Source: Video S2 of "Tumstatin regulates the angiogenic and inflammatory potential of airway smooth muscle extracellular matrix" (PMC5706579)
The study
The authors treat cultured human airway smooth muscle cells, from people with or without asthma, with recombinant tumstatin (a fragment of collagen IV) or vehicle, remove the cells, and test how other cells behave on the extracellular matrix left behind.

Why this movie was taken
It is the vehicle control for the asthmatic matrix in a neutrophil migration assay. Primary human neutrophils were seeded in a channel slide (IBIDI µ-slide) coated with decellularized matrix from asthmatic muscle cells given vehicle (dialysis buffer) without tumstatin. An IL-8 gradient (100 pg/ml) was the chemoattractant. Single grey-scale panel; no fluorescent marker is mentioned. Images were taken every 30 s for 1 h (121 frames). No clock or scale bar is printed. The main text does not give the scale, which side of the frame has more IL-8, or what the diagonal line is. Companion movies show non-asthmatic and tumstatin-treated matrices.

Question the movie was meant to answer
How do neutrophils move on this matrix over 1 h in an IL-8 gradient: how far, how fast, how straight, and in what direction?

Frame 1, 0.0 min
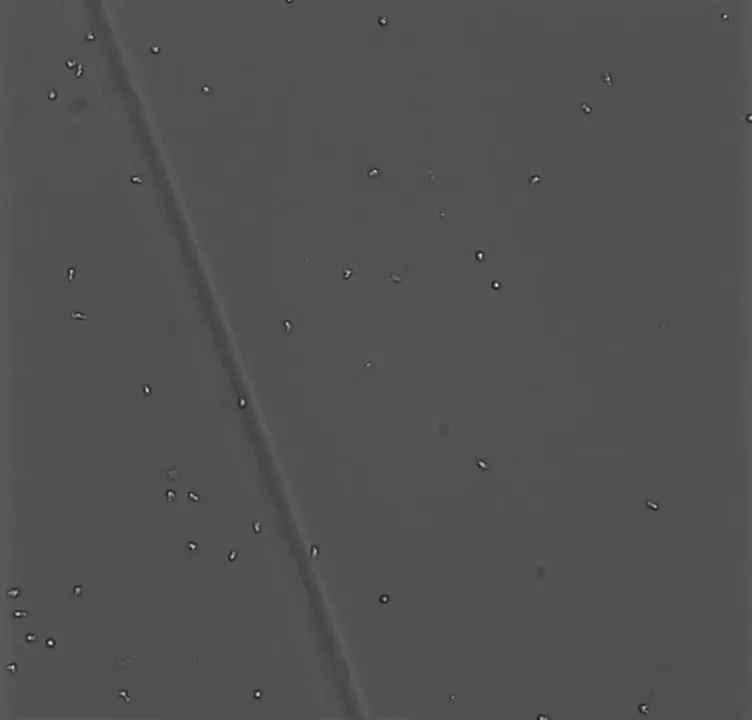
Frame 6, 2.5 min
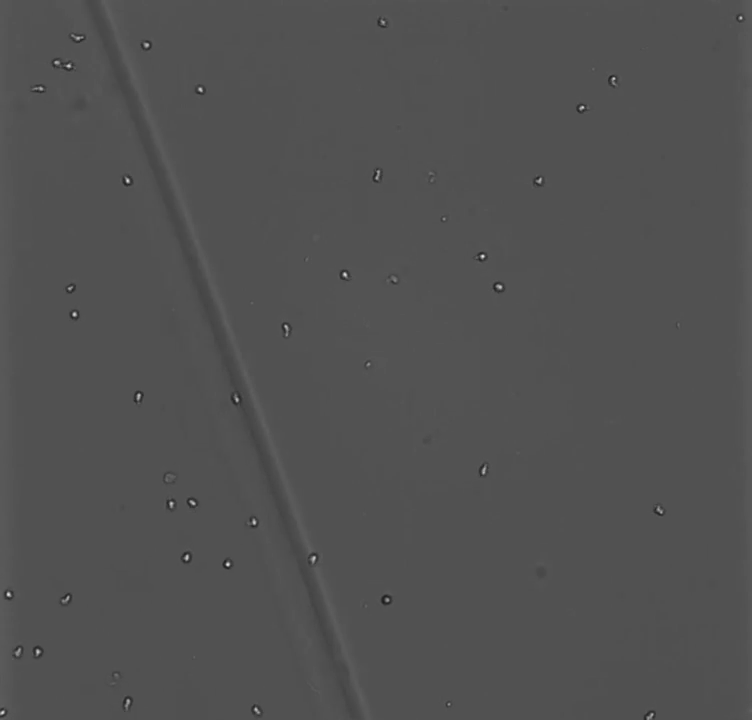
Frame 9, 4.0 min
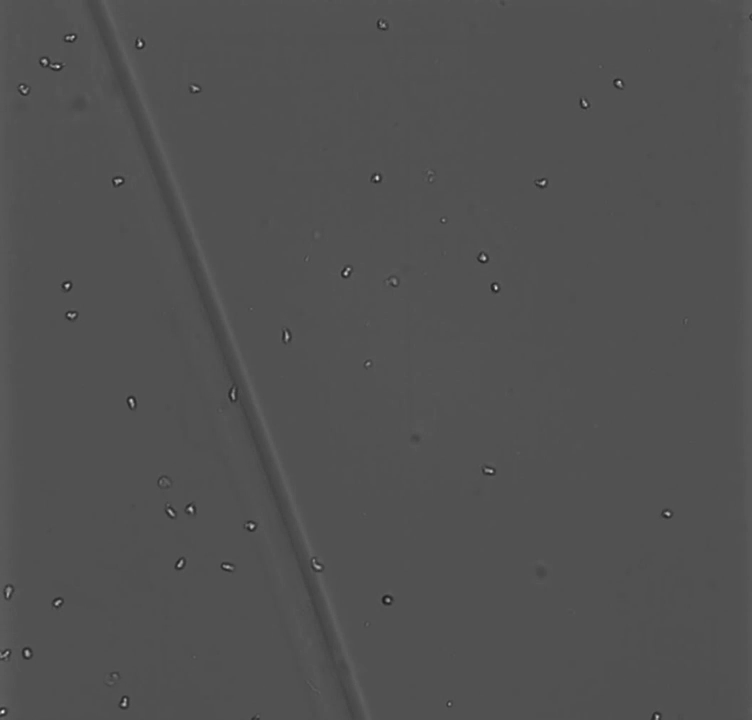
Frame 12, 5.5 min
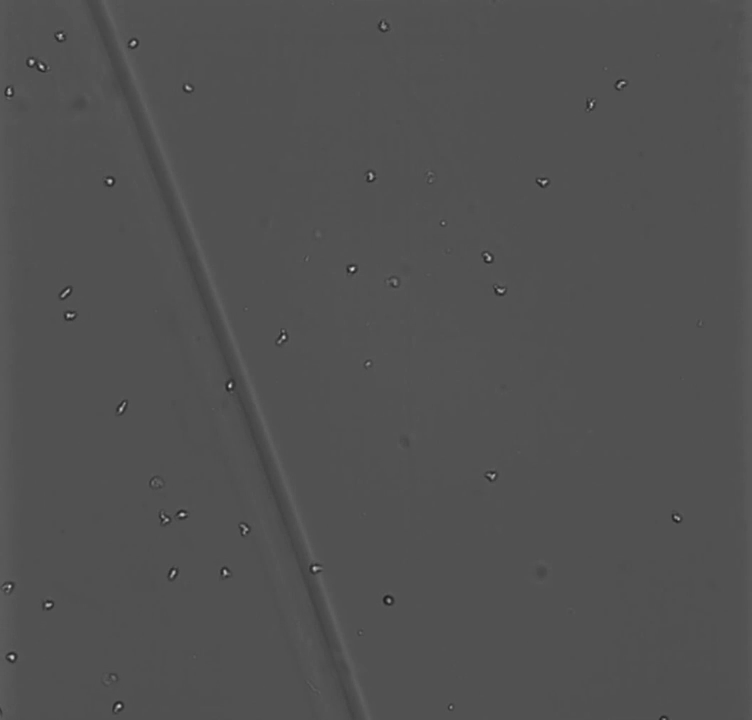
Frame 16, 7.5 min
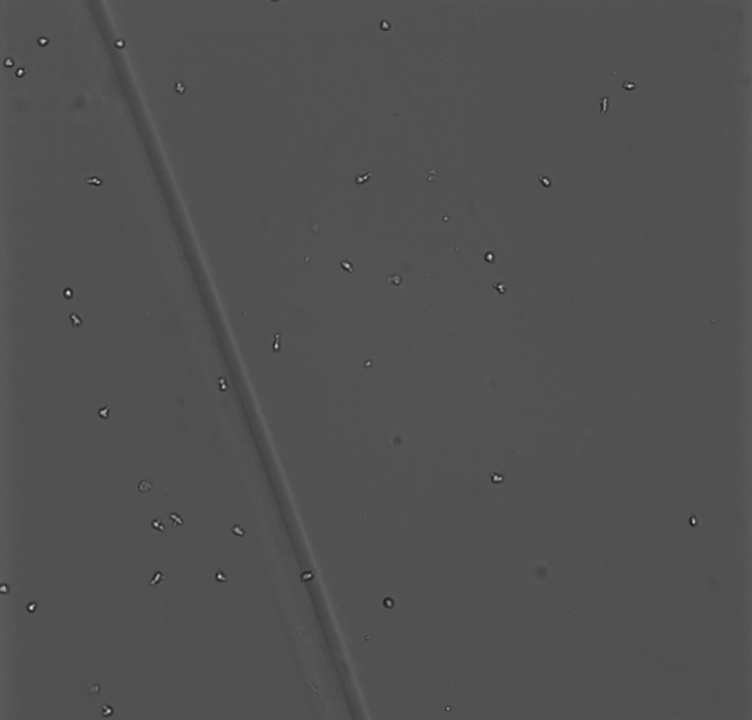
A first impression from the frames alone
A single drifting body reverses direction as it sharpens, suggesting counterflow at two heights. The frames show a broad, blurred dark body moving toward the line for about 7.5 min, pausing at about 7.5-12 min while becoming smaller and sharper, then moving away from the line for the rest of the hour. The notes recorded inward-moving blurred bodies and outward-moving in-focus bodies separately. Here one body appears to pass from one regime to the other. Inference: it sank from an upper return stream into a bottom layer flowing the opposite way, as in a slow convection or evaporation cell. Such circulation would pull on attached neutrophils and could also distort the IL-8 gradient. A flow that changed with time is the main alternative, but other in-focus bodies already drift outward during the first minutes.

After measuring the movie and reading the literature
Sinking particle reverses, revealing two opposite fluid layers
In this neutrophil assay, small in-focus particles drift outward from mid-field while most moving blurred particles, probably higher up, drift inward, and one particle was followed as it changed from the inward blurred motion to the outward sharp motion while coming into focus.

The movie was made to watch neutrophils crawl, but it also carries passive debris that reports on the fluid. The main limit first: there is no z-stack or bead calibration, so height is inferred from blur.

The observation is confirmed. One unbroken body moves left at 7.0 px/min while blurred, nearly stops around 8-12 min, then moves right at 2-3 px/min for the rest of the hour. Its edge sharpness rises from about 4 to 17. A stationary blurred spot stays at 4 throughout, so the microscope was not refocused. A stationary sharp speck rises only over the first frames, which is compression; without frames 1-6 the body still sharpens. This is one body; no clear second reversal was found.

Did the flow simply change with time? The finder's test was whether neighbours reverse together. They do not. In-focus specks go outward from frame 5, 10 of 11 of them. Blurred bodies go inward both early and at frames 65-121: 7 of 7 hand-seeded segments, from 6-7 bodies, and 10 of 13 in an unseeded census at the stricter threshold, 19 of 29 at the looser one. The contrary tracks are mostly slow and partly noise, and one blurred object wavers in direction. No sharp speck lay near the body during its inward phase. From frame 65 a sharp speck and a blurred body move in opposite directions at similar height in the frame.

The best reading, about 85%, is outward flow at the floor and inward flow above, with this body sinking through the boundary. The driver is untested. Small density or temperature differences are plausible, since the slide was cooled to room temperature and the two reservoirs held different media. Evaporation alone does not give a return layer.

In the companions, the upper layer cannot be tested. In-focus specks diverge clearly in 1 of 3 (S4).

Nothing I read in the paper or supplement mentions flow, though Figure S2A plots two opposite fans of cell tracks for this condition. Here 21 of 31 cells go left and 7 right, divided near mid-field. Whether flow causes this is untested, and S4, with diverging specks but no diverging cells, counts against simple carriage.

The nearest opened paper describes floor flow, top return and sedimenting tracers in an engineered chamber; a slide design paper denies convection without pressure. This is ordinary physics in a new setting: a useful caution, and a case for a bead control.

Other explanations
1. Flow changed in time (about 4%). Against: in-focus specks already outward at frames 5-21; blurred bodies still inward at frames 65-121. The finder's refutation test was run and passed, with the limit that no sharp speck was close to the body in its first 8 min.
2. Two bodies swapped (under 2%). Against: 121-frame montage.
3. Refocus or stage drift (under 2%). Against: stationary references keep their sharpness; opposite motions at the same time.
4. Self-propelled body (about 3%). For: its path wanders. Against: fastest while out of focus; tumbles.
5. Flow differs with place and not height (about 5%). Against: the body reverses over the same x; opposite movers tens of px apart in y.
6. Wall-driven motion of the floor layer (for example diffusiophoresis) with return above: not excluded, about 5-10% as driver; it would still be counterflow.

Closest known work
Nearest: PMC5321755 (opened by keyword). Same: density-driven convection in a microchamber carries sedimenting tracers one way along the floor and back along the top. Differs: engineered 1.3 mm chamber, catalytic pump, no cells or chemotaxis.
PMC3118187 (opened by keyword): u-Slide Chemotaxis design paper. Same: same maker (the source does not name the model); warns that evaporation and bubbles disturb the gradient. Differs: states that no convection or flow appears without external pressure; no two-layer flow.
PMC11924236 (not opened, abstract): simple solute density differences drive flow in microchambers.
Left as new: only the instance, unplanned counterflow seen through debris in one published neutrophil assay movie. My searches listed no such report, but keyword search of titles and abstracts is a weak test.

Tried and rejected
First automatic linker for blurred bodies: threshold too high, found one of the visible bodies; replaced by seeded tracks with nulls and then an unseeded census at two thresholds. The census also picks up codec block noise and slow wander, which I report but cannot fully separate. A blurred body near (600,570) goes left, right, then left; it may be more than one object and is not counted as a second reversal, and its rightward part runs against a simple picture. Specks going up and later others coming down near x 340 were left unresolved. Frame registration offsets were under 2 px.

